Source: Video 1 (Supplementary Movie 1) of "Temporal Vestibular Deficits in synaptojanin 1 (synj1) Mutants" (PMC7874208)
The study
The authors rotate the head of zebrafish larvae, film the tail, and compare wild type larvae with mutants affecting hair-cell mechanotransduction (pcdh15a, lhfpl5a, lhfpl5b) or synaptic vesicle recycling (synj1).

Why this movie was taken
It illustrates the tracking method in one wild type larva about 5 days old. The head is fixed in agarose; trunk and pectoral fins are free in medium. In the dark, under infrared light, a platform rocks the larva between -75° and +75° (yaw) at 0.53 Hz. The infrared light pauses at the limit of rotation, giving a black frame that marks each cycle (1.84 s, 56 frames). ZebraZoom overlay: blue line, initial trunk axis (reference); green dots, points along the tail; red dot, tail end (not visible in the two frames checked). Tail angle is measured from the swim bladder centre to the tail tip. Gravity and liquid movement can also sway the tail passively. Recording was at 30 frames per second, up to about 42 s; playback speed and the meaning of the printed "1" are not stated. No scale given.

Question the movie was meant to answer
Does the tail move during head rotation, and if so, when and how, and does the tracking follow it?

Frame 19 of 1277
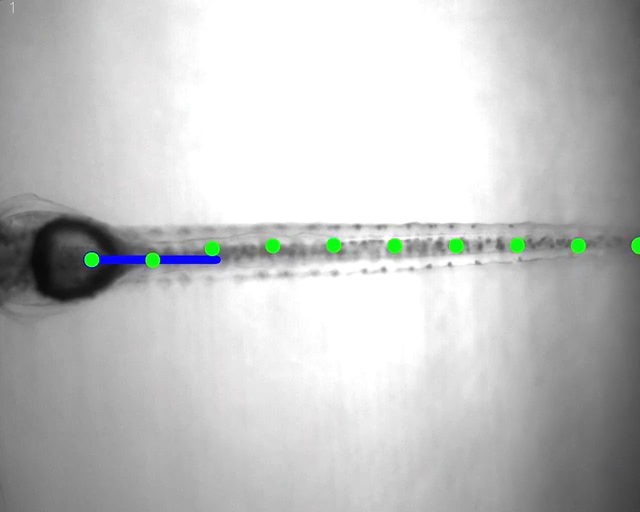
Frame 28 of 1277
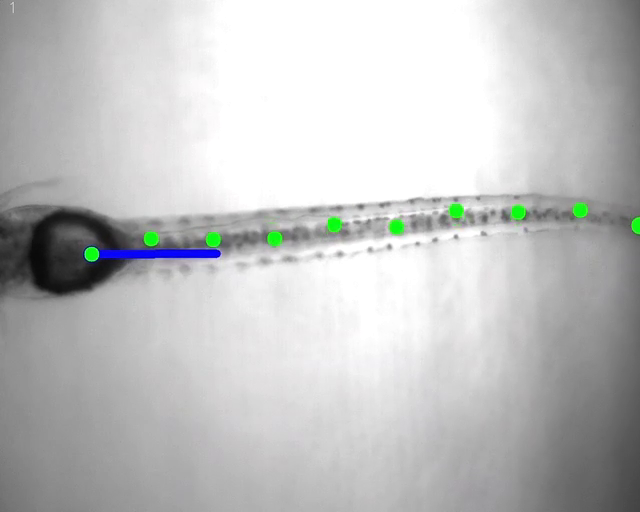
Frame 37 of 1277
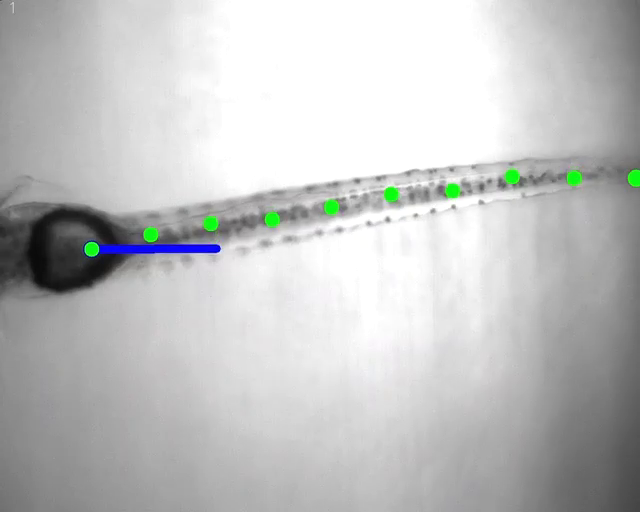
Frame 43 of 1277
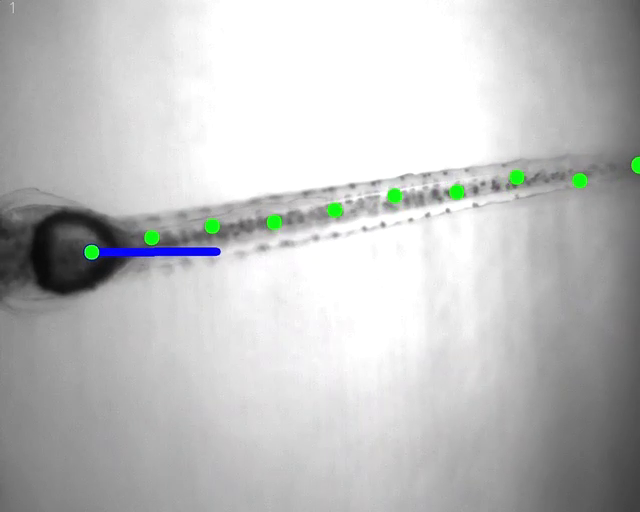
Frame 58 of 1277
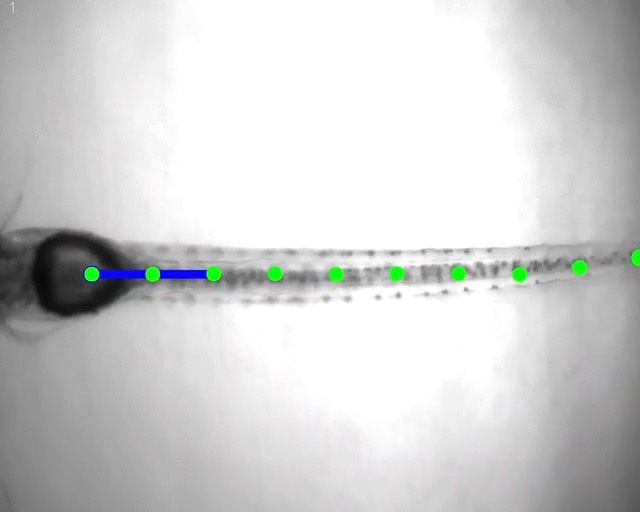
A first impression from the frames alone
The swim bladder sways in phase with tilt and toward the bend side, and might act as an internal plumb line. Seen: the kymograph shows the swim bladder region starting to move with rocking and then swaying regularly, with extremes at the dark limit frames. The tail bends to the same side slightly later (frames 37, 43, 73, 183). Known: drag should follow velocity and be small at the limits, while gravity and buoyancy follow tilt angle; a gas-filled bladder is pushed upward, and trunk tissue is usually slightly denser than water. Inference: the sway fits a tilt-following force or mount flexure better than drag. If buoyancy causes it, the bladder moves toward the upper ear and the tail bends that way too. That would match the published tilt reflex and oppose simple sagging of a dense tail. It could supply the missing 'which ear is up' information, but buoyancy could also carry the rostral trunk passively, and sagging of the mount would reverse the reading.

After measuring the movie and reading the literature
Swim bladder sway is mostly whole-picture motion
In this one filmed fish larva the gas-filled swim bladder seems to swing from side to side as the fish is rocked, but the scenery beside it slides by almost the same amount at almost the same time, so nearly all of the swing is movement of the picture or sample and not a plumb line inside the fish.

The plumb-line idea needs four tests. Two could not be run: which side is up is not stated, and there is no larva with a deflated bladder. The two that could be run came out against it, in one larva and one movie.

The first reader saw the swim bladder of a head-fixed larva sway with each rocking cycle. That is easy to confirm. The bladder outline moves about 28 pixels from side to side with the rocking period, reaches its upper extreme 1.4 frames after the black limit frame, and the tail follows to the same side with a lag growing to about 9 frames. Movement begins with rotation, around frames 19 to 22.

A plumb line must move relative to its surroundings. The foremost tissue in view moves nearly as far as the bladder, and amplitude climbs smoothly through it without a bump. Faint texture away from the fish slides along in 7 of 7 patches. Level with the bladder, in 4 of 4 time blocks, the difference between bladder and background was 1.0 to 1.1 pixels of about 14.4, and fell about a quarter cycle from the tilt extremes. Subtracting background leaves a tail swing of 56 to 72 pixels, so genuine movement survives.

Some measurements fit less well. Background shift grows from 14 pixels on the left to 19 on the right and is distorted horizontally; against background further right the difference is 3 pixels; the bladder lags local background by 0.6 frames; and it turns 3.4 degrees against 1.2 for anterior tissue. Texture depth is unknown, and background correlations are moderate.

What is seen is that fish and background shift together against the camera. The cause is untested: flexure or slack in the mount, or refraction by moving liquid, are candidates. The first reader named mount flexure as a rival and said that equal movement of head and agarose would refute the idea. Those are off screen; anterior trunk and background meet that test in substance.

The paper subtracts slow tail sway as gravity pull, liquid movement and platform artefact, and slow sway appears in all twelve long traces of Fig. 6B. Neither text nor figures mention bladder displacement or image shift. Fast reflex movements vanish without inner-ear transduction, so a bladder signal alone does not evoke them. A later study shows an active bend near the bladder toward the upper ear.

One modest point for users of the assay: the bladder is not stationary relative to the camera here, although an angle from bladder to tail tip cancels a common translation (inference). Otherwise this is an artefact and scores low.

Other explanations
1. Internal plumb line: a buoyant bladder moves toward the upper ear and supplies a tilt signal. Required tests: bladder moves relative to body and chamber (run; came out against, at most about 1 px against local background, 4 of 4 blocks); displacement is in phase with tilt (run on the residual; near-quadrature, against); direction is toward the upper ear (cannot be run); loss after deflation (cannot be run). Fast tail movements vanish in pcdh15a and lhfpl5a mutants, n=8 each, so a bladder signal alone does not evoke them; an accessory role or a role in slow bending is not excluded by that. About 2%.
2. Buoyancy passively carrying the rostral trunk. Same measurements; at most about 1 px is left. About 3%.
3. Dense trunk sagging from the agarose hinge. May explain part of the tail sway, as the paper says, but not background motion. About 5% for the bladder; open for the tail.
4. Active vestibular bend near the bladder (known from PMC10006170). May contribute to the tail swing and to the bladder's rotation; it cannot move the background. Untested.
5. Tracking or overlay artefact. Rejected: the bladder's own edges were measured; upper and lower edges agree, width 85.6 +/- 1.0 px.

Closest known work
PMC7874208 (source, opened in full): nearest. It already calls the slow tail sway passive and, in pcdh15a, a platform artefact. What is left beyond it: the bladder and the background shift too, by about 28 px in this movie; a technical point, not biology.
PMC10006170 (opened, passages): larvae, free and head-embedded, bend near the swim bladder toward the ear-up side on roll tilt; in the model the bladder region moves toward ear-down in reaction; the bend persists after bladder deflation. Same: tilt, bend near bladder, buoyancy. Differs: bladder is a mechanical element, not a sensor, and its proposed shift is opposite to the tail's.
PMC6113563 (opened, passages): the rig; states no relative motion between larva and camera because both are fixed on the platform, and that dark frames mark the platform's highest position. Differs: this movie shows apparent relative motion.
Searches for swim bladder as a gravity or balance sensor showed no direct match among openings; these other hits were not opened.

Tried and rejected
Third-harmonic test of a sin(tilt) waveform: ratio -0.044 against -0.080 expected, so the waveform does not match a pure gravity-proportional sway well and does not decide the cause. Longitudinal second-harmonic test for the sign of gravity: dropped, as horizontal shifts are distorted across the field. Background brightness as a gravity cue: tilt-locked, sign ambiguous. First background registration hit its 20 px search limit; repeated with 45 px. First edge script ran out of memory. Slow-sway phase across genotype traces as a sign of active bending: single example traces read by eye, left open.

